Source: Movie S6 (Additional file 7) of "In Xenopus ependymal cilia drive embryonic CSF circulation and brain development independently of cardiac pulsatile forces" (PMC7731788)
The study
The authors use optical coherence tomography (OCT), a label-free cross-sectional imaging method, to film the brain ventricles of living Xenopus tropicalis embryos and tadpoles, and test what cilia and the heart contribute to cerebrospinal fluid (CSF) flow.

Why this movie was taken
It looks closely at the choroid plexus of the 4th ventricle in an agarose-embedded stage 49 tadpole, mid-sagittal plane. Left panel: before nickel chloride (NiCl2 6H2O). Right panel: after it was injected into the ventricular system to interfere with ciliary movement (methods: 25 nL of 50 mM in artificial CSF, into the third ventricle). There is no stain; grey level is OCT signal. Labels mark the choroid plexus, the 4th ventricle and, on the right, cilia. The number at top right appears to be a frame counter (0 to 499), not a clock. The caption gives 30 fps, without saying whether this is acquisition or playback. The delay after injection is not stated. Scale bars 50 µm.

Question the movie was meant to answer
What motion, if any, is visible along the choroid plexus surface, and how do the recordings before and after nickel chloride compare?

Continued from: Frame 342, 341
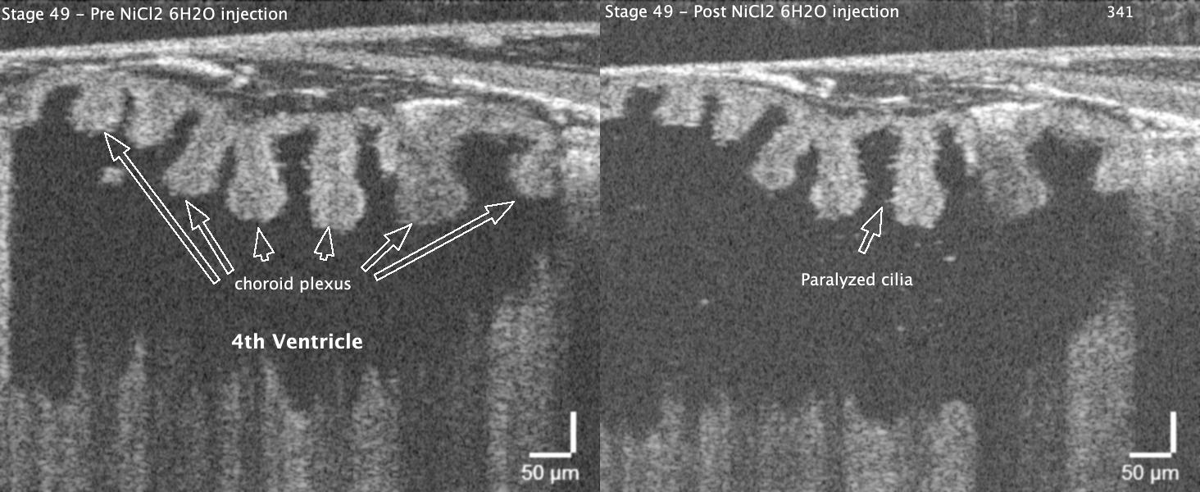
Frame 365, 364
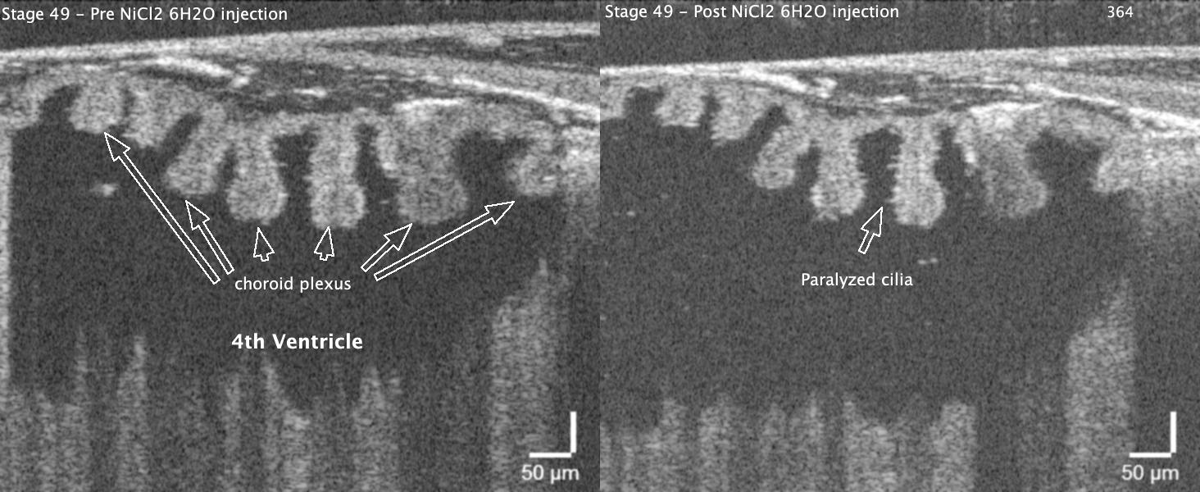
Before nickel, the CSF takes the clump through the bottom of its second circuit beneath the outermost folds. The clump goes down roughly 17 µm, then levels off and swings about 8 µm outward, while its outline goes from broad to compact to flattened. Depth, place of the turn and direction repeat the first circuit closely, which argues against settling and for a stable local eddy.

The epithelium stays still while projections on the facing edges of the two long folds come and go from count to count. This fits ciliary strokes sampled too slowly to follow. After nickel, projections in the matching gap still stand.

CSF there keeps drifting outward, but unevenly: a particle near the outermost folds moves about 12 µm, partly away from the roof, while one below the cleft beside the broad fold moves roughly 20 µm, so flow is again slower close to the outermost folds. Several deep specks appear together near 349 and are gone by 364, so some flow probably crosses the imaging plane, limiting any speed comparison.

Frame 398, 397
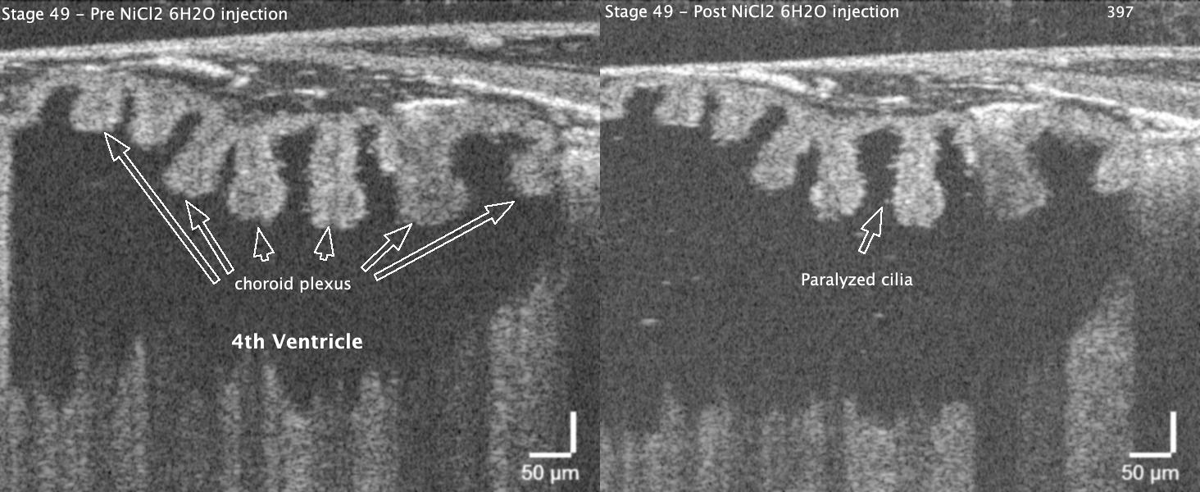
Before nickel, the CSF carries the clump outward along the lower side of its path beneath the outermost folds, by about 16 µm, and it begins to rise again by roughly 5 µm. It dims from about count 387 and is only a faint speck by 397. The first circuit also dimmed at this point, so the loop probably tilts out of the imaging plane on its outer side.

After nickel, the CSF continues its slow outward drift past cilia that look arrested. Between counts 387 and 397, one particle deep beneath the outermost folds and another below the long central fold both move outward by roughly 10 µm, the first also sinking about 5 µm. This similar travel at well-separated sites again suggests transport across the ventricle without visible beating, though its driver is still unknown.

The epithelium barely moves. Before nickel, flecks in the cleft beside the broad fold come and go from count to count, consistent with sampled beating. After nickel, the projections between the two long folds stay in place at unchanged strength, as expected of axonemes that are stalled but still attached.

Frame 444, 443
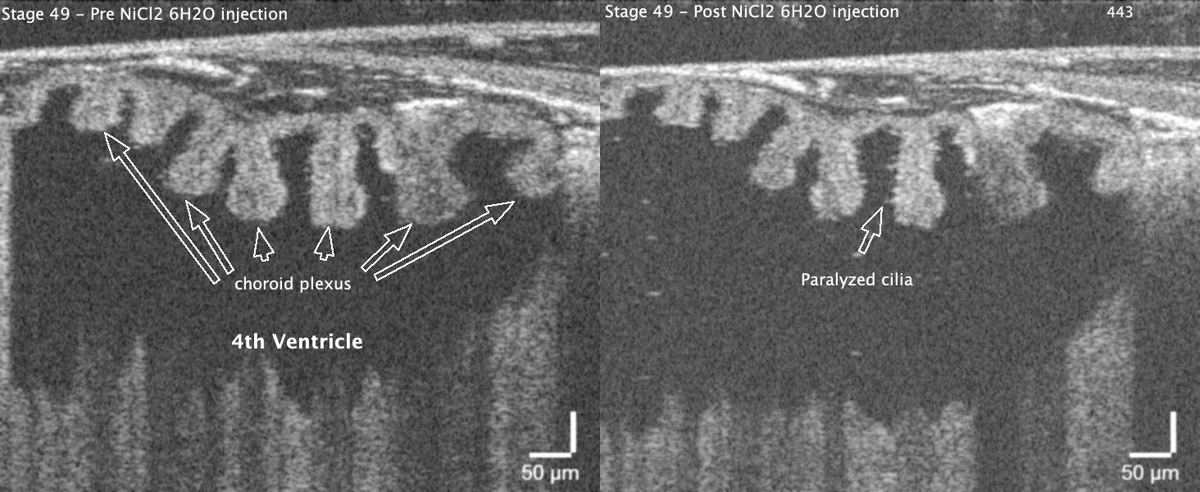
Before nickel, the CSF takes the clump out of the plane soon after count 405, on the outer, rising part of its path, and returns it by about 438 at the top, just beneath the outermost folds, moving toward the central pair. It reappears where and roughly when a third circuit of the same eddy would bring it, so it is most likely the same clump.

The epithelium holds still while the cleft beside the broad fold keeps changing: a fleck stands low at count 405, little is caught at 420, flecks are back both high and low at 428, and some show at 443. Flecks at recurring levels fit ciliary tufts sampled at different stroke positions, rather than passing debris. After nickel, the projections between the two long folds stand unchanged, fitting arrested axonemes.

CSF there keeps moving, but unevenly. A particle deep beneath the outermost folds drifts nearly 30 µm outward and about as far from the roof between 397 and 428, while a speck nearer those folds shifts only about 5 µm from 428 to 443. Other particles in this region bend down in the same way, so the stream probably turns along the end of the ventricle, and settling is not needed. Visible beating is not required for all CSF motion.

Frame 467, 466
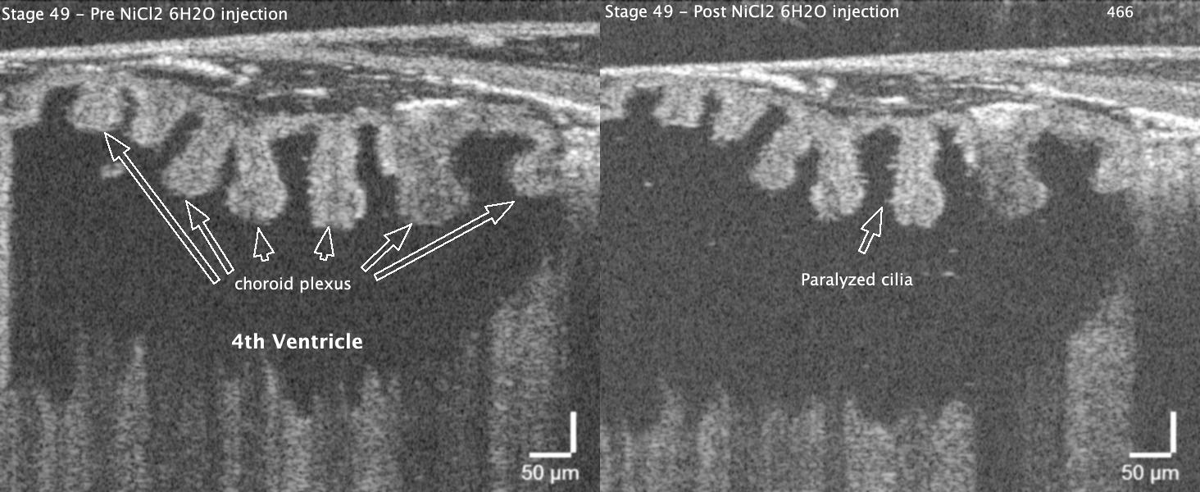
Before nickel, the CSF carries the clump over the top of its path and down again beneath the outermost folds. It moves about 9 µm toward the central pair and then some 13 µm away from the roof, brightening as it does, along almost the same line as its two earlier descents. The eddy near the plexus has therefore kept its place and direction.

The plexus surface keeps changing from count to count. A fleck shows high in the cleft beside the broad fold at 448, flecks show high and low at 452, low ones at 455 and 463, and the cleft is nearly clear at 466. The folds stay still throughout, so sampled ciliary strokes remain the best explanation.

After nickel, projections between the two long folds keep their places and their strength, consistent with arrest. A bright particle deep below the cleft beside the broad fold drifts nearly 10 µm toward the outermost-fold side between 459 and 466, at almost constant depth. CSF transport therefore continues past cilia that look arrested.

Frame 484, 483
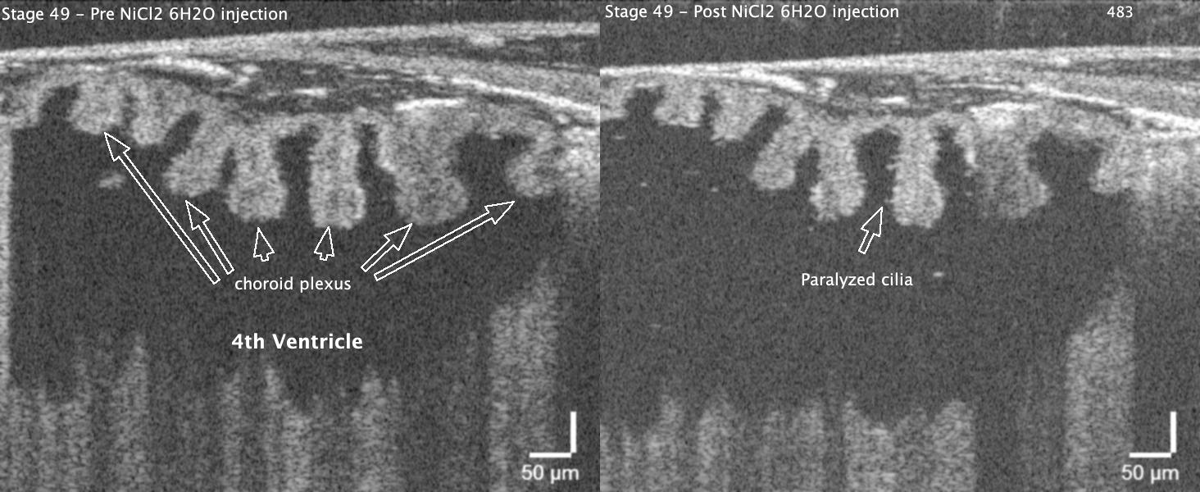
Before nickel, the CSF lowers the clump beneath the outermost folds another 12 µm or so, with little sideways travel, while it broadens. This repeats, at the same distance from the central folds, the descents that began near counts 185 and 330, and it comes about 130 counts after the second. A clump that merely settled would not keep returning to the top, so circulation explains this best.

The plexus surface still changes within single counts. In the cleft between the long central fold and its broad neighbour, flecks show low at 470, high and low at 475 and high at 478, and few are caught at 483. The folds do not move with them, so sampled ciliary strokes still fit best. After nickel, projections between the two long folds keep their places, as expected of arrested axonemes.

After nickel, CSF still drifts toward the outermost folds: what appears to be the same bright deep particle moves roughly 12 µm over 17 counts, while one near those folds moves only about 5 µm. Uneven transport thus persists without visible beating, with none of the turning seen near the outermost folds before nickel.

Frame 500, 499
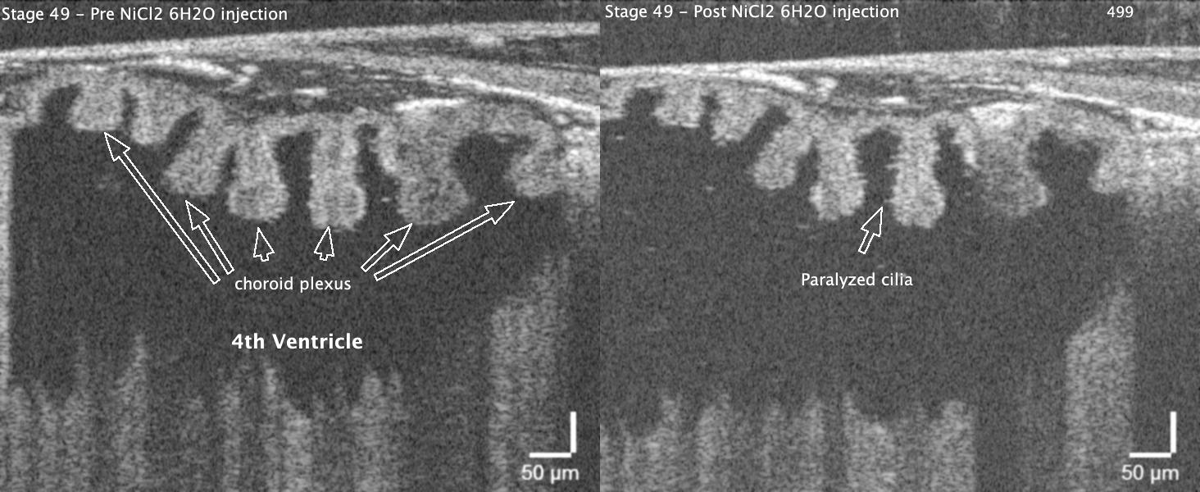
The plexus surface keeps changing from count to count before nickel, right to the end of the recording. In the cleft beside the broad fold, flecks show at counts 488, 494 and 499 in different arrangements, and little is caught in the lower cleft at 491. The folds barely move, so beating cilia sampled at different stroke positions still explain this best. After nickel, projections between the two long folds remain standing, as expected when dynein is inhibited but the axonemes stay attached.

Before nickel, the clump beneath the outermost folds slows near the bottom of its third descent and dims, but is still faintly visible at count 499. It has followed nearly the same path on each return, about 130 counts apart. After nickel, the bright deep particle drifts on outward until about 491, then is lost, and another close under the outermost folds creeps the same way at about 0.3 µm per count.

Overall, the movie supports arrested surface motility, and loss of a small recirculating eddy beneath the outermost folds, with slow one-way CSF drift remaining. It does not show how fast bulk CSF moved before nickel, or what drives the remainder.

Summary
The choroid plexus hangs from the roof of the 4th ventricle as epithelial folds. In Xenopus laevis this epithelium carries multiciliary tufts by stage 45 (PMC3848805); heartbeat can add pulsation. Before nickel, fine projections flicker along nearly every fold edge, most strongly in the cleft beside the broad fold, while the folds barely move (0-499). The pattern has essentially no memory from one count to the next, as expected of cilia beating faster than the sampling can follow, so apparent quiet moments need not be pauses. After nickel, this edge flicker is gone, and projections between the two long folds stand in the same places at steady strength throughout, consistent with inhibited dynein leaving axonemes attached. CSF moves in both recordings, but differently. Before nickel, a tumbling clump circles beneath the outermost folds (66-499), passing down the same line near counts 207, 342 and 472. After nickel, most particles drift one way, toward the outermost folds, at a median of about 0.6 µm per count and about 0.3 just beneath those folds, with no circling there. Counts cannot be converted securely to seconds.

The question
Yes for the surface, partly for the fluid. Before nickel, projections flicker along the plexus without matching movement of the folds; after nickel, they persist in place (0, 126, 318, 397, 499). This contrast supports ciliary motion before injection and arrest afterward. The movie does not resolve individual strokes or beat frequency, and it lacks a vehicle-injected control, so injection effects or a slightly different plane remain possible. Beneath the outermost folds, circulation before nickel is replaced by slow outward drift. Bulk flow cannot be compared, because before nickel the main lumen holds almost no trackable particles. The authors' bead recording of the plexus (Movie S7) is more telling: the bead pattern is replaced within about 5 counts before nickel, but largely persists over 20 counts after.

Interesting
1. Before nickel, a clump circles beneath the outermost folds in a loop roughly 40-50 µm across, returning about every 130 counts and moving toward the central pair on the fold side. After nickel, particles at the same place creep the opposite way. Cilia on the folds probably drive the eddy, which could keep CSF mixed near the epithelium. I am fairly sure of the circulation, moderately of the cause, since there is one clump and one plane. Small neutrally buoyant beads imaged in volumes before, after and on washing out nickel would test it.

2. CSF drifts after apparent ciliary arrest, faster in deeper fluid than close under the outermost folds, and turns along the end of the ventricle. Surviving cilia elsewhere, residual injection flow, convection or the heart could drive it. The roof rocks by about 0.1 µm or less every 20-22 counts in both recordings, which would suit a heartbeat if counts are 30 per second. Yet the authors report unchanged CSF circulation after cardiac ablation at stage 46 (Movie S8), and earlier Xenopus work found no heartbeat dependence, though another study it cites saw slower flow when anesthesia slowed the heart (PMC3848805). I am sure of the drift, not its cause. Track beads after vehicle or nickel, with and without cardiac arrest, at several delays.

3. Before nickel, flecks return to the same levels in the cleft, with a weak tendency to recur every third count. This could be an aliased beat rhythm of discrete tufts. Confidence is moderate for fixed sites, low for the rhythm. High-speed imaging of the same site, then acetylated-tubulin staining, would separate these.

